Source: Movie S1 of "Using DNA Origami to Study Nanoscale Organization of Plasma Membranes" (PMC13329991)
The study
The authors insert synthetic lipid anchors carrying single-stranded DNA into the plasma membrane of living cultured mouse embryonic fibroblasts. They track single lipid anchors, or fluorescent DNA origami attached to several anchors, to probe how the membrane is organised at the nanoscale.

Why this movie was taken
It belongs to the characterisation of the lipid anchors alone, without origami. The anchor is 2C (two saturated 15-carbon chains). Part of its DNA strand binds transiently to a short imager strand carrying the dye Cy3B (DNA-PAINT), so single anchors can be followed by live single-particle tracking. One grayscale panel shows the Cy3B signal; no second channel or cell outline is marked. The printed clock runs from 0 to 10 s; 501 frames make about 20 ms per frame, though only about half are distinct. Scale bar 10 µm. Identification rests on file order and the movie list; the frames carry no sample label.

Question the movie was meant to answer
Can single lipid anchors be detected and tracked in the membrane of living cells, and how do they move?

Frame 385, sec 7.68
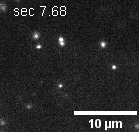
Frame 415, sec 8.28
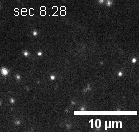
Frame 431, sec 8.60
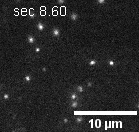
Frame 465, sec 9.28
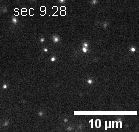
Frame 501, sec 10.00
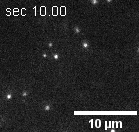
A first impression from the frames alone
Slow anchors recur in one marginal area while anchors elsewhere stay fast. Notes give about 0.3 and 0.15 µm²/s here at 8.28–8.60 s, about 0.3 for two molecules up to 9.28 s and about 0.3 for one until 10.00 s. An anchor on the right at 8.30–8.60 s gives about 1.5, and one fast neighbour (about 1.2) shares the slow area. The sheets show three to five signals there at 8.56, 9.14, 9.28 and 10.00 s. Inference: a submicron to micron patch of slow membrane (dense cortical actin, adhesions, ordered lipid, or close glass contact), with a faster path through or above it. The notes treat these as individual molecules, so a regional pattern is untested.

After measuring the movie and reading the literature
Slow lipid anchors occur cell-wide, not one patch
Three of nine membrane anchors tracked near one cell's upper-left margin really moved several times more slowly than usual, but equally slow ones occur elsewhere in the same cell and fast ones share the spot, so this one movie does not show a slow patch of membrane, although a mild one cannot be ruled out.

The first reader saw lipid anchors moving slowly at the cell's upper-left margin in the last 1.7 s and asked whether they mark a slow patch of membrane. What would settle the cause cannot be run here: there is no actin, adhesion or height image, no second 2C cell, and only 501 of the paper's frames. I tracked the movie and asked whether those molecules are slow, and whether the place makes them so.

Some molecules are slow. Three of nine tracks in the area, at 0.11, 0.32 and 0.38 µm²/s, fall below what chance gives if every anchor moved at 0.85; a fourth, 0.49, does not. One of the three is less certain because it crosses a neighbour.

The place is not shown to be special. Slow tracks make up 4 of 9 inside the area and 7 of 22 outside (p=0.68), and relinking changes little. Four of the nine are fast (1.1-1.5), and one passes 0.33 µm from a slow one. Shuffling tracks over positions gives no significant clustering. The same ground in earlier frames was ordinary: 0.78 against 0.83 (16 and 90 tracks, p=0.79). That test would have caught twofold slowing 99% of the time, but 1.3-fold only 31%, and it cannot speak to a patch that formed late.

Some results lean the other way. Anchors nearer the edge are slower (rho 0.29), more than an open-boundary simulation gives; walkers that bounce off the boundary do reproduce it (34% of runs at least as strong). A margin strip shows 0.63 against 0.85 (p=0.09), and local steps in the corner are short. Mild slowing is not excluded. Spot width, a rough guide to height, is ambiguous: one slow anchor is blurred like glass-bound spots, another is sharp, and a weak cell-wide link with speed may exist.

What is seen is a spread of mobility in this cell, wider than one diffusion constant allows. The paper plots such a spread for 2C anchors in Fig. 1e,g, median 0.27. Fig. 1d, the same cell, shows modes but not speed; Fig. S1 adds no map of speed, and Fig. 3 maps one origami track only. Regional mobility tests and lipid heterogeneity are in print (PMC8704140, PMC9463655). I judge the regional claim unsupported: molecule-to-molecule variation, noticed where slow molecules lingered.

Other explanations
1) True slow patch (cortical actin, adhesion, ordered lipid). For: 0.3-0.5 local one-step values, margin 0.63 vs 0.85. Against: 4/9 vs 7/22, shuffling and out-of-window tests. Lasting twofold or stronger slowing about 3%, since that test would catch it in 99% of draws; mild slowing about 15%. A patch that formed only after 8.2 s is not tested by earlier frames, and the window alone has too few tracks.

2) Close glass contact, or top and bottom membrane overlapping. For: slow 687 is as broad (sigma 1.51 px) as static spots outside the cell (median 1.54), its fast neighbour 739 sharper (1.15); blur-corrected width vs D has rho -0.38, stronger than six simulated nulls (-0.05 to -0.30). Against: slow 671 is the sharpest of the upper-left tracks (1.04); raw rho -0.01, although the nulls gave +0.14 to +0.42; median width of slow and fast tracks in the area is alike (1.25 vs 1.22). So a weak link between width and D is not excluded cell-wide. About 10-15% as the cause of some slow values, overlapping with the other readings.

3) Localisation error or defocus: error inflates apparent D and was removed. Rejected.

4) Linking errors: three of four slow tracks are unchanged at search radius 3, 4, 5 px; 687 is split at its crossing. Minor.

5) Static glass-bound imager: 66 of 203 tracks were immobile and excluded. Rejected.

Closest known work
Nearest: PMC8704140 (opened): TIRF single-molecule tracking in 1-4 µm² quadrats with statistical tests of regional mobility; most specimens homogeneous, some cells heterogeneous. Same question and scale; membrane proteins, not a lipid anchor. Nothing established is left as new here.
PMC9463655 (opened): single phospholipids vary in space and time with apparent dual mobility; 10-100 nm scale, gold label.
PMC9698391 (opened): lipids about 0.3 µm²/s, a third of time slower; spectrin and septin zones, not focal adhesions, slow PI(4,5)P2. Inner leaflet.
PMC7662714 (opened): SM and GM1 slower in focal adhesions, PC and cholesterol not; FCS with adhesion marker.
PMC7652837 (opened): receptors slower on basal than apical membrane.
PMC4659588 (abstract only): Rac1 slower near the leading edge; a protein.
PMC7443568 (abstract only): asks whether topography explains the spread in D.

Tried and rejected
- Upper-left box vs elsewhere, split by time: p=0.61, 0.85, 0.71.
- Disc scan and Moran's I with shuffling: null; inserted patch found over the whole movie, missed in the window alone.
- Edge-distance correlation: looked significant, exceeded an open-boundary null, but matched a reflecting-wall null.
- Spot width as height proxy: ambiguous.
- Out-of-window test: null, three linking radii; power measured.
- Margin strip: weak trend, p=0.09 and 0.24, not significant.
- Other movies: too few mobile tracks.

